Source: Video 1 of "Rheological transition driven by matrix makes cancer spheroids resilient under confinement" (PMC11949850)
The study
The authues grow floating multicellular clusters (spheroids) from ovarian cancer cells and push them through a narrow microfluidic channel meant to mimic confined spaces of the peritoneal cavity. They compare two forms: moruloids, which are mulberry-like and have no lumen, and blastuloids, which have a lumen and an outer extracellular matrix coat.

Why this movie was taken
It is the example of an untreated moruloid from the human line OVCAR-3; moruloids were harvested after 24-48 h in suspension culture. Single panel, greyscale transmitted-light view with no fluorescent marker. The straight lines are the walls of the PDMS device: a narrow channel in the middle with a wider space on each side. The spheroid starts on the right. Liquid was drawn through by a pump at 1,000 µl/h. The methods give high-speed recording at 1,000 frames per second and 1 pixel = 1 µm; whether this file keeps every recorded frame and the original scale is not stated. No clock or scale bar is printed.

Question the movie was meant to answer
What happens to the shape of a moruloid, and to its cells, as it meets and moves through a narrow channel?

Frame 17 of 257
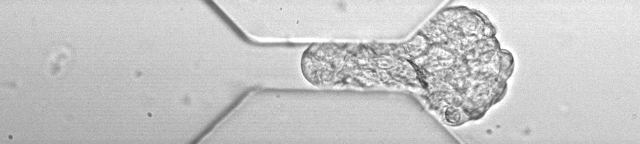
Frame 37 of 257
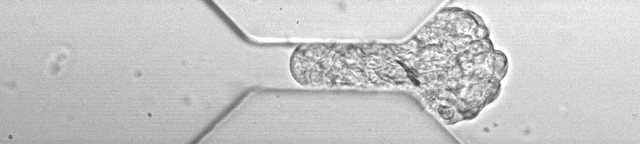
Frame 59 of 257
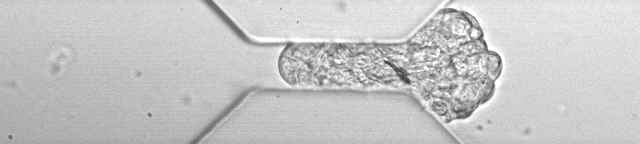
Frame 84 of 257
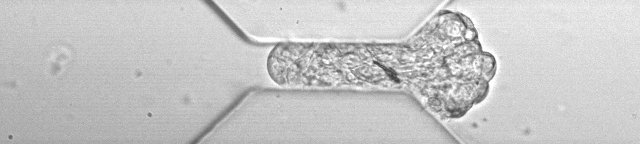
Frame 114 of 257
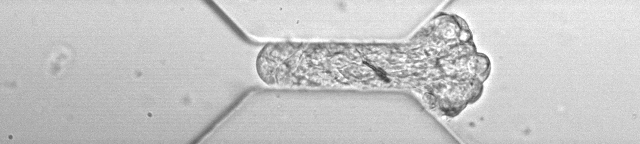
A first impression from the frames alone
Upstream specks act as flow tracers and suggest the cluster nearly seals the channel, so the load is not constant. Seen: two specks beside the lower funnel wall drift slowly toward the throat while the cluster creeps, accelerate from about frame 242, and jump forward in 255-257; a speck farther back stays fixed and is probably stuck. Inference: fluid behind the cluster moves only about as the cluster lets it, so the pump's set flow is largely blocked and suction may build in compliant tubing or PDMS. The notes left open whether near-constant creep means viscous yielding under steady load; a rising load would change that reading, and a discharge of stored suction could contribute to the final surge.

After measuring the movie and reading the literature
Squeezing tumour cluster nearly stops the surrounding flow
In one movie, a tumour cell cluster squeezing through a narrow channel acts almost like a cork: specks of debris in the liquid behind and in front of it nearly stop and then speed up as it leaves, so the pull on it may not be steady, although no pressure was measured.

No pressure was measured, so whether the load on this cluster changes is untested. What can be seen is that, in this single transit, the moruloid behaves almost like a cork. The two specks the first reader noticed drift towards the throat, nearly pause, and speed up from about frame 220; a third is stuck. They sit beside the cluster and are weak evidence. Two other specks, one farther behind and one in front, are better: both slow as the cluster plugs and race as it leaves. With a withdrawing pump downstream, liquid leaking past at the set rate would carry the front speck several pixels per frame; from frame 20 to 242 it moves 0.15-0.6.

With the paper's stated rate, depth, frame rate and scale, tissue passes mid-channel at under 1% of the pump setting during creep and about 70% in the last frame. Sealing is gradual. In frames 5-20 the front speck outruns the cluster, and leakage may match the cluster's own flux until about frame 100.

Tracers slow and then speed up in 3 of 4 other plugging movies. V3 was measured throughout; V5 was measured until release and then judged by eye; V11 was judged by eye. V2 was only viewed. V4, where nothing plugs, flows throughout.

Several results count against the wider reading. V3 kept about half its later flow for 25 frames with a cluster lodged. Its burst at ejection, twice the later speed and real by its longer streaks, lasted about three frames and returned roughly a tenth of the flow missing just before. That suits local recoil, or storage large enough to hold suction nearly steady, as well as a discharge of built-up suction. V4's overshoot lies within its ordinary wander. In V1 the upstream speck moved less during creep than its surge speed predicts. V1 itself ends before any overshoot could show, and shrinking resistance as the last tissue enters can explain the surge.

So near-blockage in V1 is likely, a non-constant load plausible, and a surge driven by stored suction unproven. The passages and the two figures I opened, Fig 1 and Fig S3, report none of this; Fig 2, S1 and S2 could not be opened. The principle is known: for elastic capsules under a fixed-flow pump, measured pressure climbs during blockage and falls at exit. What remains is a caution for these movies, which a pressure trace or beads on both sides would settle.

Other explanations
1. Specks stuck or dragged. The far dark speck is stuck (0.0 px). S1 and S2 hug the cluster at nearly fixed spacing and may be tethered debris; B and D are not. 10% as a full explanation.
2. Large leakage carries the pump flow. Needs D to move several to about ten px/frame; it moves 0.15-0.6 at f20-242. Excluded as the main path after about f20, real before it. 3%.
3. Pump not delivering its setting, or a parallel path out of view. Methods list single-channel and two-channel designs; the 10x single-channel one fits, but Video 1 is not assigned to either. A bypass would make the load nearly constant. V3/V4 free flow (10-14 px/frame) is roughly the setting under the stated scale. 12%.
4. Storage so large that suction barely changes in one passage. V3's small, short burst favours this or local recoil at ejection. 30%.
5. The surge is geometric: less tissue left to squeeze, lower resistance at any load. Not separable here; main cause of the surge 65%.
6. Time or scale error. If the file skips frames, creep is an even smaller share of pump flow. Fig S3 stills at consecutive seconds show that some moruloids take seconds. The Fig 1C scale bar, read by eye, suggests a channel of about 30 um rather than 46 px = 46 um: factor 2-3 in numbers, not in sign.

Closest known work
Nearest opened: PMC5605504 (passages). An elastic microcapsule driven by a syringe pump at fixed flow plugs a constriction; measured pressure rises to a maximum and drops at exit. Same: soft plug, fixed-flow pump, release. Differs: inert capsule about 700 um in glass, pressure measured, no cells, no tracers described. Left as new: only that stalled tracers are visible around living ovarian spheroids in this device, and the caution for reading these movies.
PMC7281095 (opened, passages): an air cavity in the syringe delays flow changes in microchannels. Same: compliance separates pump setting and flow. Differs: no plug.
PMC10045894 (not opened, abstract opening): microfluidic micropipette aspiration of spheroids in parallel pockets.
PMC9072532 (not opened, abstract): single MCF-7 cells under applied pressure differences.
PMC13197843 (not opened, abstract): tumour clusters in capillary bifurcations.
Five queries only; absence in print is not established.

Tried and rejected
S1/S2 as flux gauges: rejected, beside the cluster and among debris it left behind. Closed flux budget from B: rejected; in creep (f100-218) B moves about 3 times less than its surge calibration predicts, near tracker noise and at unknown depth. Overshoot in V1: not testable, file ends during ejection. Roughly 25-frame oscillation in V5: pump pulsing or camera vibration not separable, since it is in phase everywhere and the supposed wall window probably included the cluster. Short-period oscillation in V1 cluster speed: also in the wall, so noise. V5 cross-correlation after f763: false matches, images used. V4 single-frame value of 20.6 at f45: likely a matching error, not used. Cluster projected area falls from about 15,700 px2 (f6) to 13,200 (f231) and rises again: mask includes halo, not interpreted. Numbers of missing and returned flow in V3, and the leak estimate, were worked by hand from checks.

